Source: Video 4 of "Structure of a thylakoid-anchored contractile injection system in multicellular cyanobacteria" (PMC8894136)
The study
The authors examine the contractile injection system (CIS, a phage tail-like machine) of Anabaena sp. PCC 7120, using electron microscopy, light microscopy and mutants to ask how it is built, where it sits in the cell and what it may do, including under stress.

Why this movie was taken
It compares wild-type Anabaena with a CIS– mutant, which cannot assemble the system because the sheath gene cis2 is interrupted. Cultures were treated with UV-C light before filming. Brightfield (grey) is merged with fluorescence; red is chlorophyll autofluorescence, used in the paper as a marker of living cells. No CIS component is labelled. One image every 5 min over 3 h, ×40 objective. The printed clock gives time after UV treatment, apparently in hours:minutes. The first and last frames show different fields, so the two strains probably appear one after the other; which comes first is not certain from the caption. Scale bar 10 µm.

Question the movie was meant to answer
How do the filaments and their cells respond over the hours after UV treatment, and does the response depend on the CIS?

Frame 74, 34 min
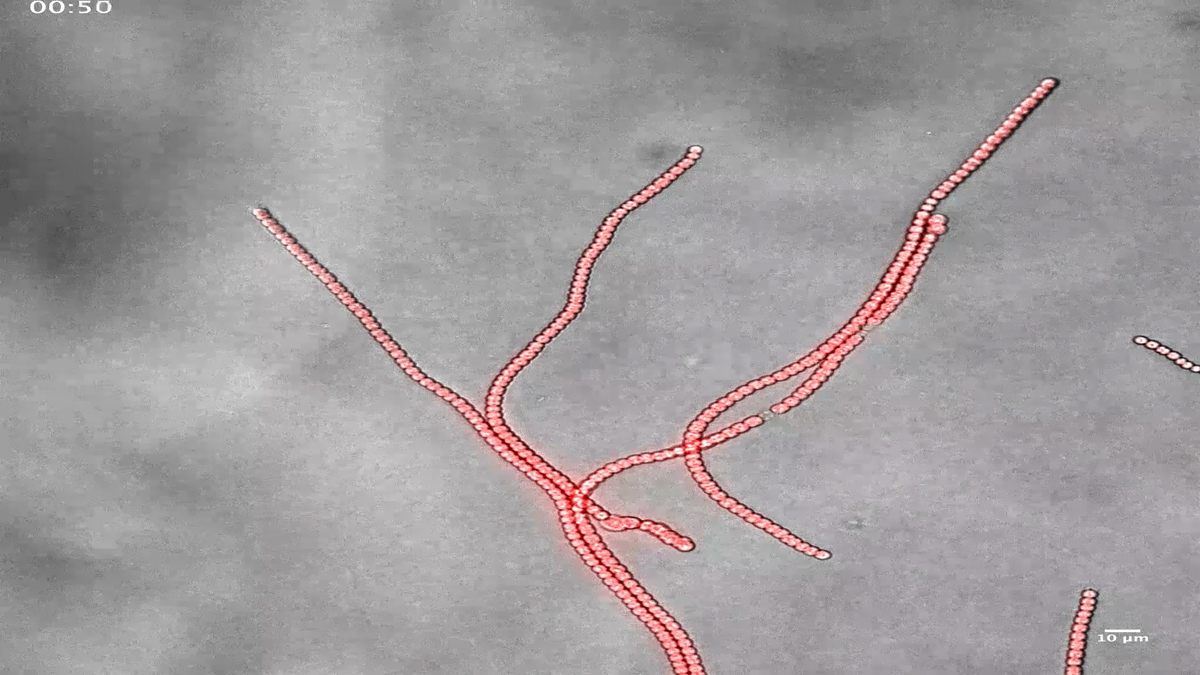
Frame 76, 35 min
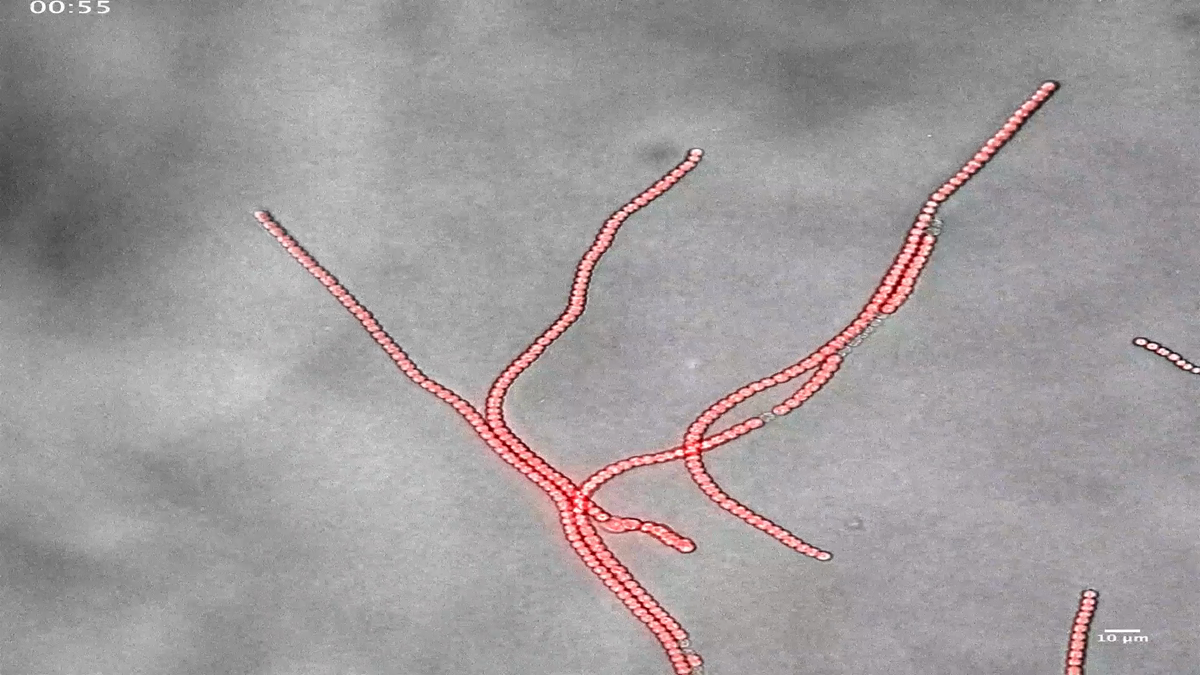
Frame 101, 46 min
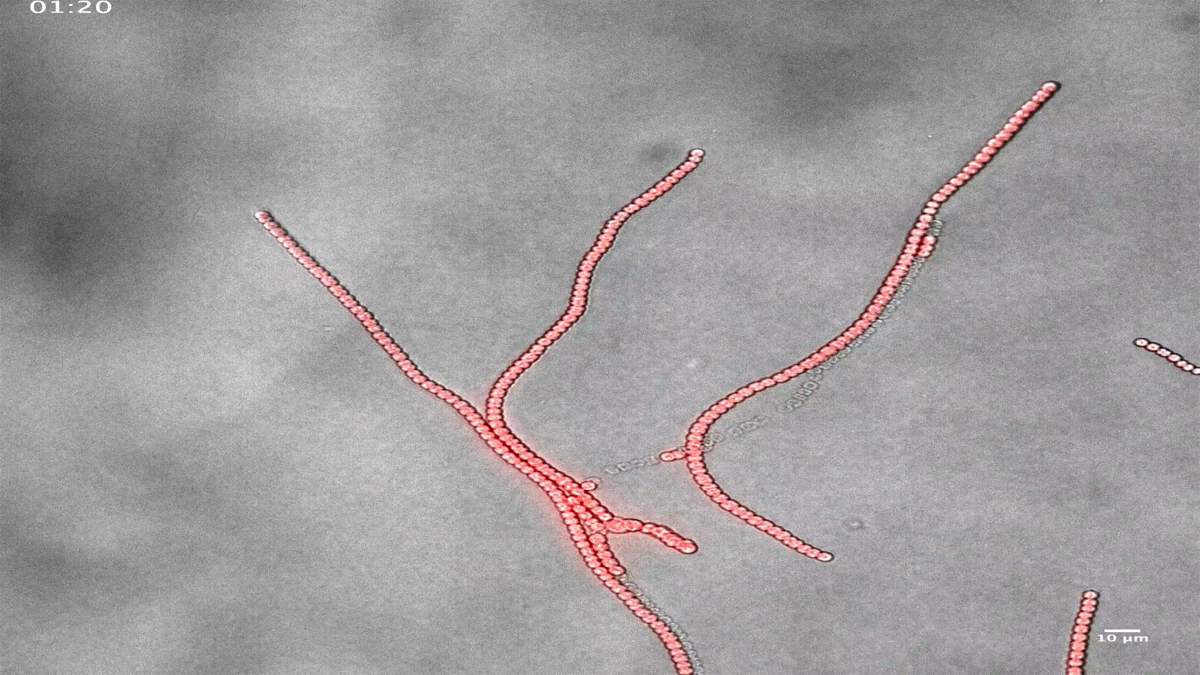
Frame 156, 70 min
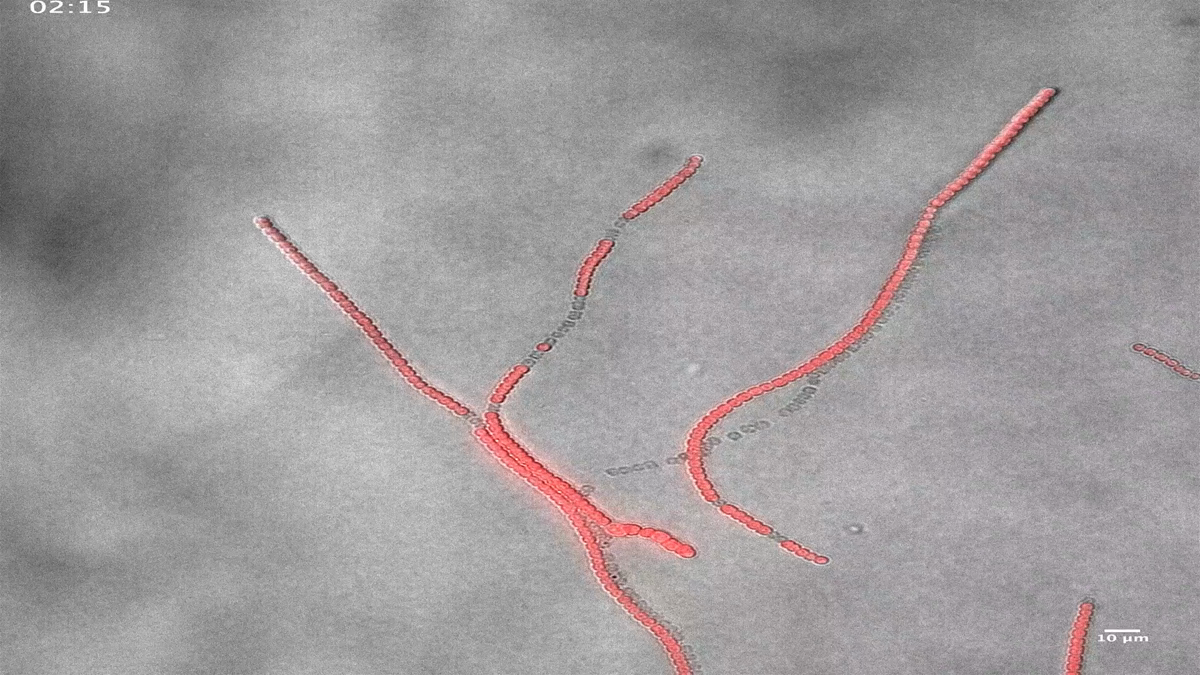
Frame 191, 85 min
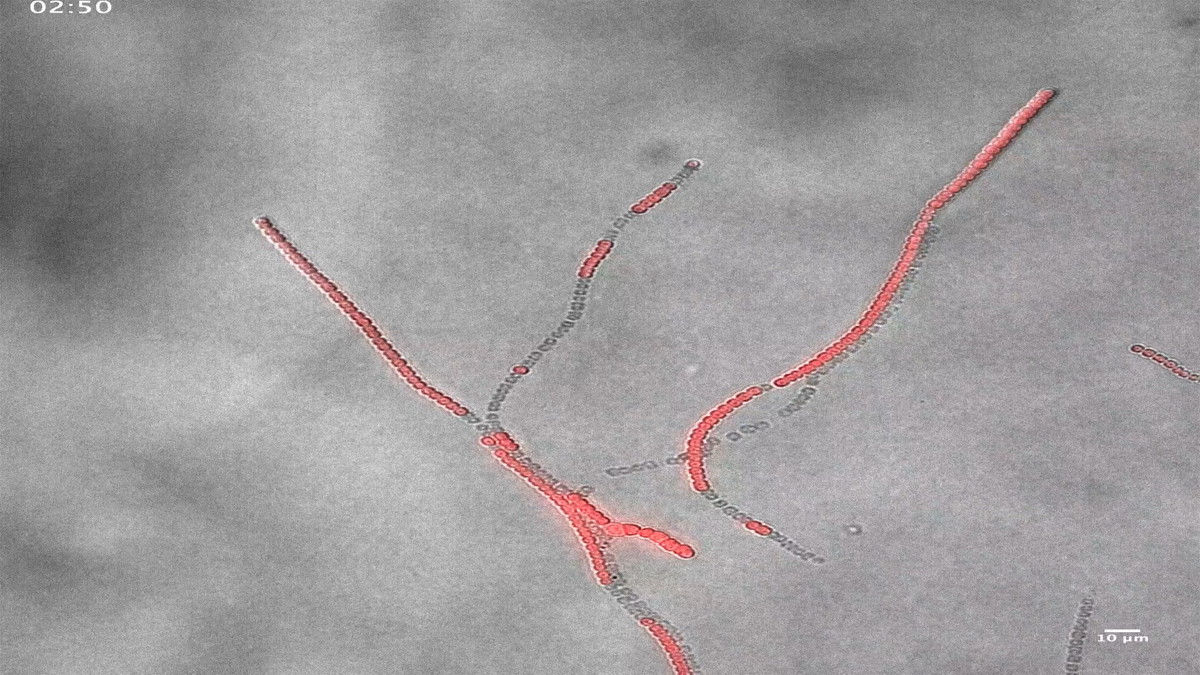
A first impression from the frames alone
Membrane-bound chlorophyll signal vanishes within one 5-min interval although cell-shaped remnants stay. Frames: cells go from pigmented to no clear signal between consecutive images, without visible gradual fading, and leave ghosts. Known: chlorophyll sits in thylakoid membranes, and the study's ghost-cell tomogram still shows thylakoid sheets, so lysis alone need not remove the pigment. Inference: the loss may reflect strong quenching, photobleaching once the cytoplasm is lost, or sudden release of soluble phycobilisomes that normally feed energy to chlorophyll. The reporter may therefore mark loss of energy coupling rather than loss of chlorophyll.

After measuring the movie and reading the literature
Dying cells brighten red, then go dark
After UV, most dying cells of this filamentous cyanobacterium lose their red glow within minutes and leave a ghost; in the one faster movie all 22 dying cells first brightened and 9 of 22 showed red blebs, which fits soluble light-harvesting protein coming loose and leaking out, although no spectrum was taken to prove which pigment it is.

The test that would settle the pigment, spectra of flaring cells and ghosts, cannot be run on these videos, and the flare described below is not visible in the main movie. What follows is bounded by that.

A UV-killed Anabaena cell usually loses its red glow abruptly and leaves a ghost. In the main movie 89 of 158 wild-type and 91 of 156 mutant losses ran from above 75% to below 25% of baseline within one 5-min step; 23 and 40 took three or more steps. The median then sat at about 6%. Brightfield texture at the same spots stayed about twice the background's 95th percentile for an hour, and zooms show empty rings. The observation stands for most cells, in one field of each strain.

Is chlorophyll disappearing? The paper's other time-lapse, every 2 min with a green channel, says more. Of 22 cells that died, 14 had no intermediate frame; red fell to 0.07 while green stayed at 0.98. Survivors did not fade, so bleaching is not the cause.

Red rises first. All 22 dying cells exceeded 1.05 times the survivor-corrected baseline and 16 exceeded 1.15; one of 23 survivors exceeded 1.15 in the last 11 frames. Green did not rise with it. Red area spread relative to green beyond the survivors' 95th percentile in 20 of 22. Red-only blebs appeared beside 9 of 22 dying cells, always before darkness, and beside none of 23 survivors. Saturation may inflate the spread and hide part of the flare.

That is what was seen. The mechanism is inferred. Red was excited at 575 nm, where phycobilisomes absorb far more than chlorophyll. In this strain they are soluble and pass energy on within 180-190 ps; uncoupled phycocyanin emits for 1.6 ns, and a 3% uncoupled pool gave 22% of emission at 650 nm. Uncoupling should brighten a cell and escape should darken it. Ghosts keep thylakoids but lose wall and outer membrane. Against this, most mutant ghosts show an intact cytoplasmic membrane, lysed Microcystis released chlorophyll, and heat-killed Synechocystis lost every pigment peak.

The first reader was right to doubt the marker and to list phycobilisome release. Bleaching is excluded, quenching is unlikely, and lost coupling alone has the wrong sign.

The source shows the abrupt loss, and its Extended Data Fig 7d shows the specks, but no passage read describes the flare or blebs. Each component is known from PMC7203587 and others; the single-cell order, in one tagged field, is what is left as new.

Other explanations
1) Chlorophyll-bearing membrane is shed or lost, about 0.17. For: blebs could be thylakoid-derived vesicles lacking CIS; heat-killed Synechocystis (60 C, 5 days) lost all pigment peaks; mannitol-lysed Microcystis released chlorophyll. Against: thylakoids fill ghosts, and green (Cis11-sfGFP plus autofluorescence) stays at 0.98.
2) Quenching of pigment that stays in place, about 0.10. Against: red spreads and forms blebs before loss. It may add to the darkness.
3) Photobleaching, about 0.03. Against: survivors under the same light are stable, and loss is asynchronous.
4) Enzymatic pigment breakdown, about 0.03. Against: 2-min time scale, blebs.
5) Focus, scaling or compression, about 0.02 for the loss and 0.1 for the flare. Against for the flare: green in the same cell and survivors at the same time do not rise. Slight defocus between colours and saturation remain possible.
6) For the flare only: PSII closure or damage (an Fm-like rise) rather than phycobilisome uncoupling, about 0.25. It would not explain red-only blebs, but those were seen in only 9 of 22.

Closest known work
Nearest opened: PMC8894136 (source), same events and images; red attributed to chlorophyll. Nearest mechanism opened: PMC7203587 (passages), Anabaena PCC 7120 with 580-nm excitation: fast transfer and a bright, long-lived uncoupled phycocyanin pool; no death, no imaging.
Also opened in passages:
- PMC4673099: uncoupled phycobilisomes contaminate signals read as chlorophyll; bulk, no lysis.
- PMC3247844: red/green viability assay, 435-nm excitation, fading attributed to chlorophyll breakdown; phycocyanin and chlorophyll peaks both gone after 5 days at 60 C.
- PMC9039742: mannitol lysis of Microcystis with periplasm widening, outer-membrane vesicles and chlorophyll release.
Not opened (abstracts only): PMC2518951, PMC8012758 (decoupling without lysis).
What is left as new: the single-cell order flare, spread and sometimes blebs, then darkness, measured in 22 dying cells of one field.

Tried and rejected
- Flare in the main movie: not found at the median (0.83, 0.86). Saturation and 5-min steps limit the test; no claim made there.
- Blebs as a general feature: rejected, 9 of 22; 2 of 22 had neither a bleb nor a flare above 1.15x.
- 'Vanishes in one interval' as a rule: rejected, 56-58% in one step.
- Photobleaching: survivors stable.
- Focus shift for the flare: green unchanged.
- Strain difference in abruptness: 56% versus 58%, one field each; no CIS claim.
- Dark residual (about 6%) cannot be told from compression and background, so nothing is said on chlorophyll left in ghosts.
- Ten searches, several on release or lysis, found no report of the flare; open subset, titles and abstracts only, so absence is weak.

